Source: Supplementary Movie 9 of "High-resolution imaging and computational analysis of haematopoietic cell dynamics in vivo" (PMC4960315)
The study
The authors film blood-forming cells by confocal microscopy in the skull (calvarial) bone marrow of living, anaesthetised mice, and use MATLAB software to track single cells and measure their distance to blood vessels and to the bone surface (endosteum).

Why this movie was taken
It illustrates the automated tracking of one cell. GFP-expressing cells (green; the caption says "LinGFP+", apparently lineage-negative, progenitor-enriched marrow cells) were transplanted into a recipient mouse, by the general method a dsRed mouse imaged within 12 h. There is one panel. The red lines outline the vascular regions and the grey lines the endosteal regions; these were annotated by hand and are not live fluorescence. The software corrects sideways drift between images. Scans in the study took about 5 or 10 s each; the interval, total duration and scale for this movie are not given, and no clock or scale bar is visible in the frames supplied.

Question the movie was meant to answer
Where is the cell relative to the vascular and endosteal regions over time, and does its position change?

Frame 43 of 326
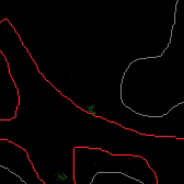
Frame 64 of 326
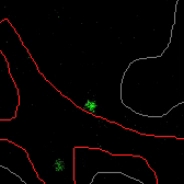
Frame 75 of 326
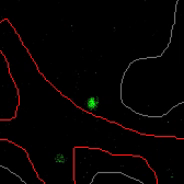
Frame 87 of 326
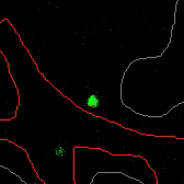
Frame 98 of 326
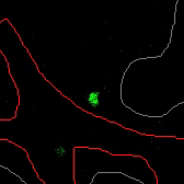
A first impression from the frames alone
The cell's net route points away from the vessel more than toward the bone. Seen: across about five cell diameters the net path is fairly straight and lies within roughly ten degrees of perpendicular to the stretch of vessel wall where the cell first appears. The nearest bone at that time lay about fifty degrees off this heading. After each pause the cell mostly resumes the same general course, and it does not return toward the vessel. Inference: its persistence may be set by something graded outward from the vessel (a repellent or adhesive gradient, oxygen, or a guiding stromal fibre), with the pass near bone a by-product of geometry. Angles are approximate eye measurements from the contact sheets. Residual drift along one image axis, and the fact that this is one cell, limit the claim.

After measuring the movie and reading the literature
Blood-forming cell crawls away from a vessel
In one of one cells that made such a trip, a transplanted blood-forming cell crawled about 80 micrometres nearly straight away from a blood vessel while only skirting bone; an equally straight track in a random allowed direction would match it 14-28% of the time, and the source paper already plots the distances.

Untested first: the cause. No cue, stroma or host channel is shown, and only one of one cells made such a trip, so whether the vessel sets the heading cannot be settled here.

What is seen holds up. The cell appears at the edge of the red vessel outline and ends deep in the marrow. Its net path is 62.6 px, about 83 um when scaled to the paper's own plot. Its heading is 7-10 degrees from the perpendicular to the wall and about 60 degrees from the nearest bone at the start. Distance to the vessel climbs from 3 to 65 px; distance to bone falls from 30 to 15 px, then recovers to 24 px. The first reader's five cell diameters is nearer three by blurred size, and the course swings after frame 223. Faint signal lies on the vessel side of the outline before the cell brightens on the marrow side, consistent with exit through the wall, though depth is unknown.

Drift is a fair worry, since the second cell also moved up the image before reversing. Background registers to within a few pixels and a dim spot stays within about 5 px from frame 60 while the cell moves nearly 60 px. Before frame 60 this is less secure.

The statistics point both ways. Against chance: walks with the cell's own steps and turns reshuffled rarely stay as aligned with 'away from the vessel' (P 0.0002-0.020), even among those that travel far (P 0.0016-0.047). But reshuffling destroys the track's straightness. Rotating the real track about its start keeps it, and 14-28% of orientations that avoid vessel and bone align as well (29/205 to 58/207); counting all orientations, 4-10% do. One constant heading also fits the steps at least as well as the vessel direction (0.90 against 0.84). So the cell is truly persistent; a straight course begun at a wall suffices for its direction.

No second case was found in 5 movies opened: tracked cells in Movies 6, 7 and 11 moved about 11 px or less, and the Movie 2 cell moved only about 9 um after rolling. The paper's Fig 4b shows a cell leaving a vessel and returning.

The paper describes this cell as going from vessel towards bone, while Fig 3b plots vascular distance rising to about 87 um and endosteal distance 41, 20, 32 um. The imbalance is therefore published; only the angle is left, and papers read in passages did not report it. A modest re-reading, worth running on all 31 Lin- tracks.

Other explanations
(1) Outward cue graded from the vessel: about 10%. For: 7-10 deg alignment, no return, P 0.0002-0.047 against reshuffled walks. Against: 14-28% of allowed rotations do as well, and the Fig 4b cell leaves a vessel and returns. (2) Stromal fibre or tissue channel: about 10%; would explain the straightness, but none is displayed. (3) Attraction to bone: about 2%; mean cosine 0.02 and the cell passes the bulge. (4) Residual drift as the whole cause: about 3%; argued against after frame 60, but it could contribute about the first 10 px.

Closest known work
Nearest: PMC4960315 itself (opened): same cell and distances in Fig 3b; left over is only the angle to the vessel normal and the null tests. PMC4649139 (passages): transplanted stem/progenitor cells in calvaria, straightness scored as directed against random; in passages read, distances are to bone and no angle to a vessel is given. PMC5343427 (passages): transplanted marrow cells crossing calvarial cavities and vessels; no heading statistics in passages read. PMC9346000 (passages): tibial stem cells, speeds, no vessel-normal heading in passages read. PMC5527048 (passages): simulations on vessel maps argue megakaryocytes need no directed migration; similar null logic, different cell. PMC2820276 was unavailable.

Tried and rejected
Drift as the full explanation: rejected after frame 60. Other candidate fixed spots: unusable, two on outlines and one on the cell's path; one near (103,20) was too weak. Second cell as shared drift: not supported by low step correlation and reversal. Second cell as another exit: stays inside the vessel outline while visible. Bone darkness as landmark: no contrast in the expected sense. My first reading that alignment is simply 'one in ten by chance' was too easy: the step-wise test against reshuffled walks came out against it, and the rotation test replaced it.

